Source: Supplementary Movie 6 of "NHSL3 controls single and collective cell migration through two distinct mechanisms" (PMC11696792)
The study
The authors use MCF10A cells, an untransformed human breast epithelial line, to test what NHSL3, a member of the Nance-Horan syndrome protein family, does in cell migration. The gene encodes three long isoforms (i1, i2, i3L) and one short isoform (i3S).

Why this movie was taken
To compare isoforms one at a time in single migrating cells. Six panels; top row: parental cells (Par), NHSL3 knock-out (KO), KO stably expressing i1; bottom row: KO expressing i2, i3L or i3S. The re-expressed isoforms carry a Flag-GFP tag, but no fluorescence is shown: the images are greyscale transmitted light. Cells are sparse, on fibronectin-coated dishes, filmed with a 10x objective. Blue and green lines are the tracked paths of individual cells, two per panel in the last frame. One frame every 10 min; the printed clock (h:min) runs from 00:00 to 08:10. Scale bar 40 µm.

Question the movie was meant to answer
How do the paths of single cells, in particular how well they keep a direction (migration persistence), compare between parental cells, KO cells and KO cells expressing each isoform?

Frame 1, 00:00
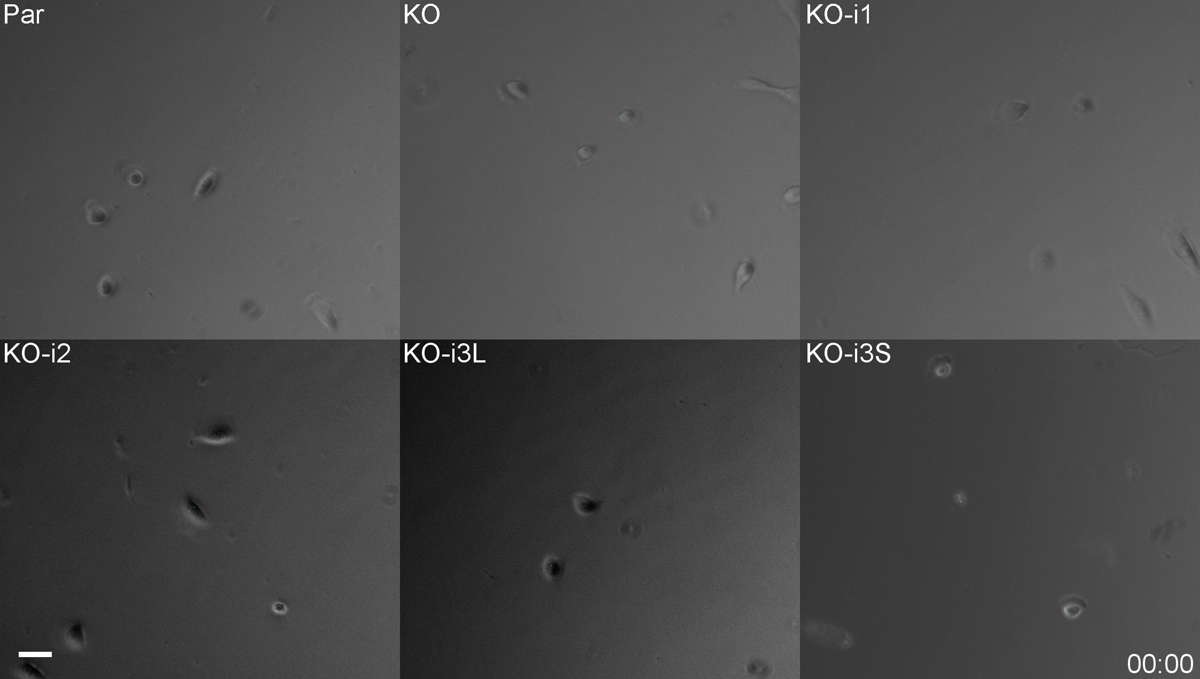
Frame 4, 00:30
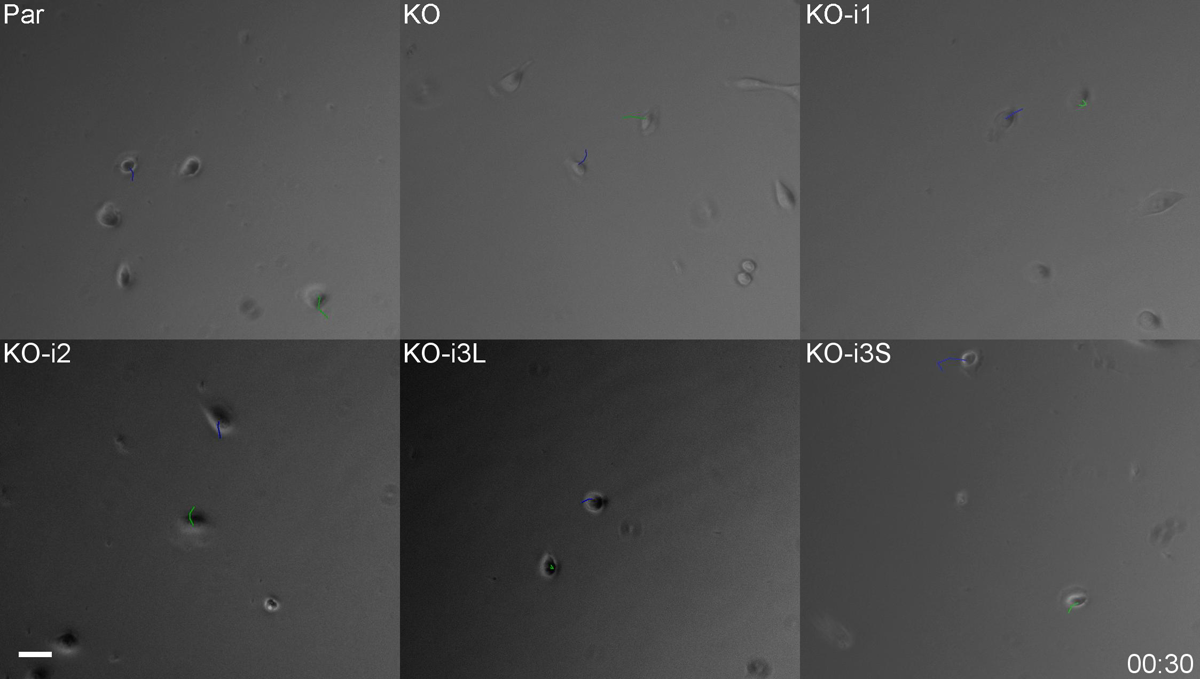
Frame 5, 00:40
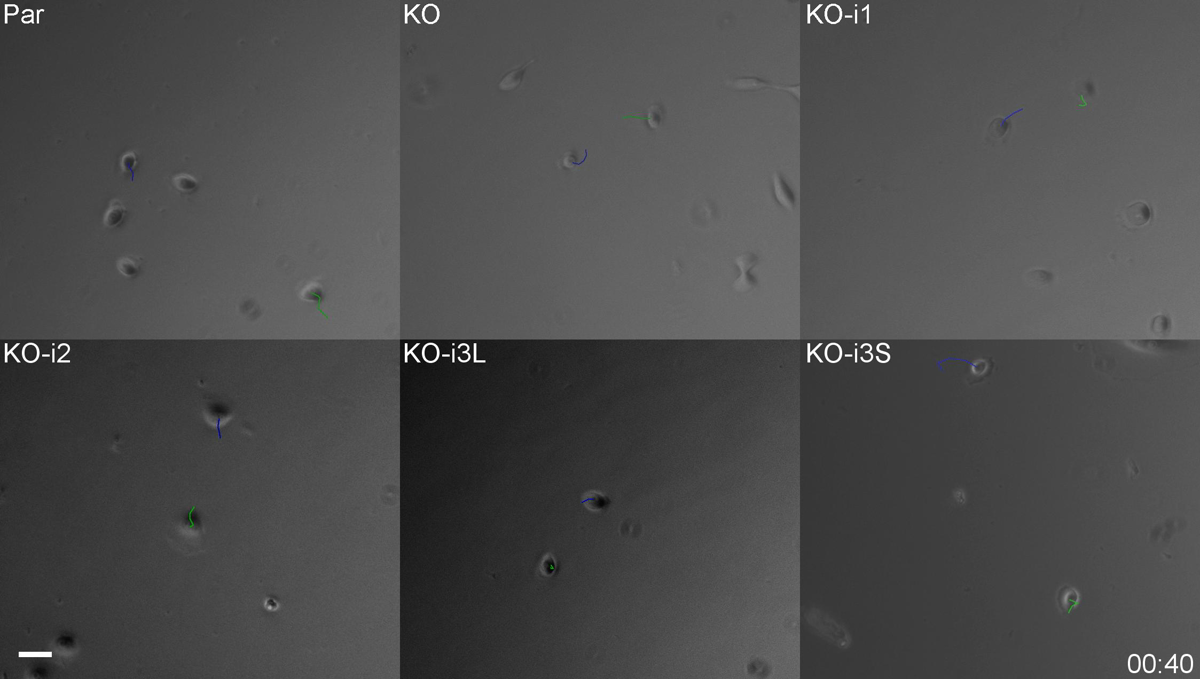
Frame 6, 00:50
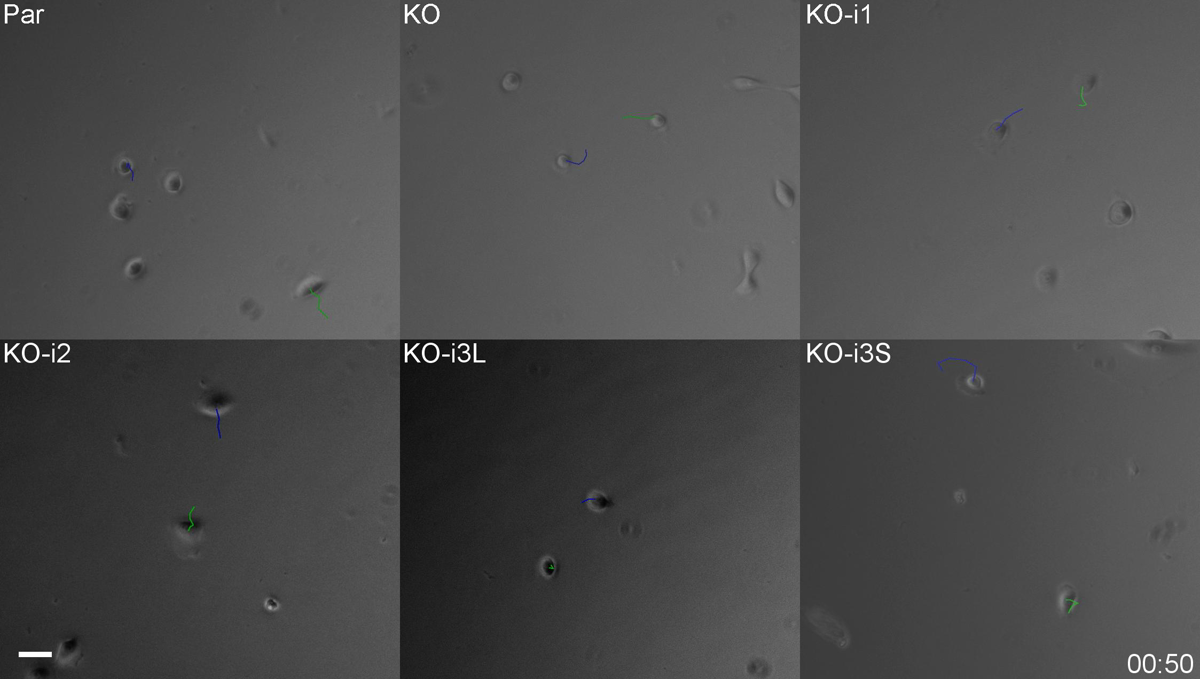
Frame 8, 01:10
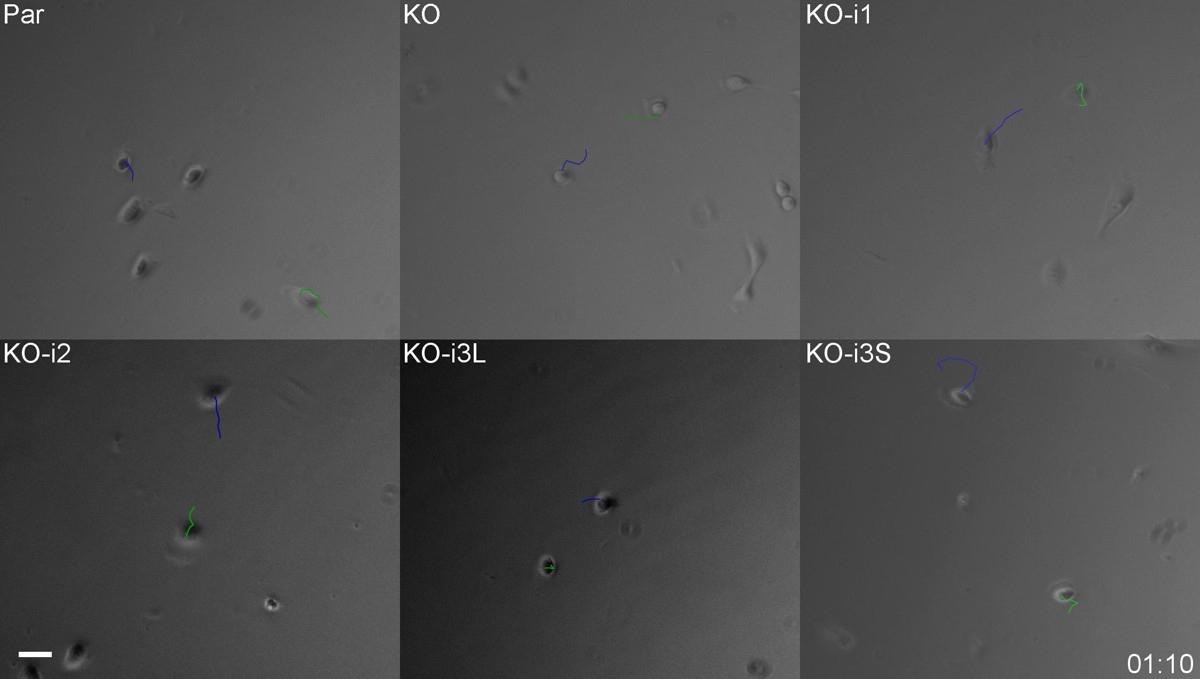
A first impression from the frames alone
KO cells turn gradually while parental cells take jagged paths: NHSL3 may normally destabilise direction. Seen: both KO paths are smooth arcs or long runs (successive-step cosine 0.77 and 0.73 in my notes), while parental paths are jagged (0.49 and 0.55). My notes report the same direction of difference for KO clones in the study's Movie 2. Inference: NHSL3 may limit the lifetime or positional stability of the leading edge, so losing it makes the front last longer. Only two tracks per genotype are shown, and the faster KO movement lowers the share of marking error in each step.

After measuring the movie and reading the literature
Cells lacking NHSL3 keep their direction longer
Single breast epithelial cells without the NHSL3 protein turn less between successive steps than normal cells do (2 of 2 against 2 of 2 tracked cells in this movie), which is the headline result the paper itself reports from 60 cells per group.

The finding is real, and it is the paper's own main result. In Movie 6, 2 of 2 tracked knock-out cells turn less between 10-minute steps than 2 of 2 tracked parental cells: mean cosine 0.77 and 0.66 against 0.25 and 0.47. Locating the same cells from image texture, without the drawn lines, lowers the KO values but keeps the order (0.49, 0.53 against 0.24, 0.31). Large steps alone, or KO tracks shrunk to parental speed, also keep it.

One test came out against a broad reading of this movie. With 30-minute steps the four cells overlap (0.58, 0.77 against 0.54, 0.62), and net displacement over path length does not separate them. These four cells therefore show a short-term difference only. The KO cells shown are also faster, whereas the published KO population is slower; speed cannot explain the published effect. Two cells each of KO-i2 and KO-i3L look parental-like at 10 minutes here, unlike Fig. 2c, which shows how little two cells per line can prove.

The other movies carry the longer-lag effect. At 30-minute steps 14 of 14 tracks lacking NHSL3 or i3S (0.47 to 0.93) exceed 10 of 10 control tracks (-0.16 to 0.44) across five movies. Long-isoform knock-down and i3S rescue stay in the control range and the R135D mutant does not. In Movie 2 the two KO clones lie close together and apart from parental cells, so the reader's clone-spread refutation fails. These cells were chosen by the authors, and my 10-minute readings outside Movie 2 were unreliable.

The paper plots all this with 60 cells per group: Fig. 2c for this experiment, Fig. 1 for knock-down, two clones and a second cell line, and Fig. 3a again. It calls NHSL3 'a negative regulator of migration persistence'.

On cause, the movie is silent. 'NHSL3 limits directional persistence' is supported by the paper; 'it limits the lifetime of the leading edge' is untested inference. The authors' evidence points to i3S bringing 14-3-3theta to lamellipodia, and they find no role for the NHSL3-WAVE interaction, which weakens the WAVE route suggested by the reader. The nearest other paper is NHSL1 knock-out in B16-F1 cells, which raises persistence through a different family member linked to Scar/WAVE. Nothing new remains beyond a direct measurement of lamellipodium lifetime, so interest is low.

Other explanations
1. Marking error plus slow movement makes the two parental paths look jagged. For: the gap closes at 30 min in this movie. Against: independent centroid, big-step and speed-scaled tests; 14 of 14 against 10 of 10 at 30 min elsewhere; published KO cells are slower. Sole cause 0.05; contributor to the gap size here 0.5.
2. Clone variation. For: one KO line in Movie 6; both clones carry the same insertion. Against: in Movie 2 the clones lie close together (30-min 0.81/0.93 and 0.70/0.82) and apart from parental (0.44/0.43); siRNA in two cell lines and i3S rescue. 0.02.
3. Choice of example cells. For: inverted speed here; i2 and i3L cells unlike Fig. 2c. Against as sole cause: n=60 averages. Contributor 0.5.
4. Release of WAVE/Arp2/3 as for NHSL1. For: NHSL1 loss does so in B16-F1. Against: authors find no role for the NHSL3-WAVE interaction, cortactin unchanged, additive double knock-down. 0.1.

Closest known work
PMC11696792 (source, opened): same cells, comparison and directional autocorrelation, n=60; it contains the whole finding. What is left is only a direct lamellipodium-lifetime measurement, which this movie cannot give. PMC8478917 (opened): NHSL1 knock-out in B16-F1 raises persistence by 51-53% and speed by 52%, and NHSL1 reduces lamellipodia stability via Scar/WAVE; differs in paralogue, cell line, speed direction and mechanism. PMC10272187 (opened): PPP2R1A and the NHSL1 WAVE shell complex in MCF10A persistence; different protein. PMC8073056 (abstract only): Arpin as negative regulator of persistence.

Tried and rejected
Overlay reader 1 lost tracks; reader 2 was clean for the main Par and KO panels and most of Movie 2, but incomplete elsewhere and read at least one cell twice (Movie 7 si_i3S; probably Movie 9 i3S). Its pooled p values (0.006 and 0.0095) are dropped, for duplicates and author-chosen cells. In it Movie 3 (0.33 siNHSL3, 0.34 control) and the Movie 7 double knock-down (0.32, 0.20) did not separate from controls. Reader 3 followed both cells in every panel; its 10-min values outside Movie 2 are unusable (many negative, tips jumping back and forth), and its 30-min values could be affected too, though similarly in all panels. The two Movie 9 KO tracks overlap and may be partly swapped. Automatic tracking of untracked cells mixed in debris and was not used to compare genotypes. One script failed.

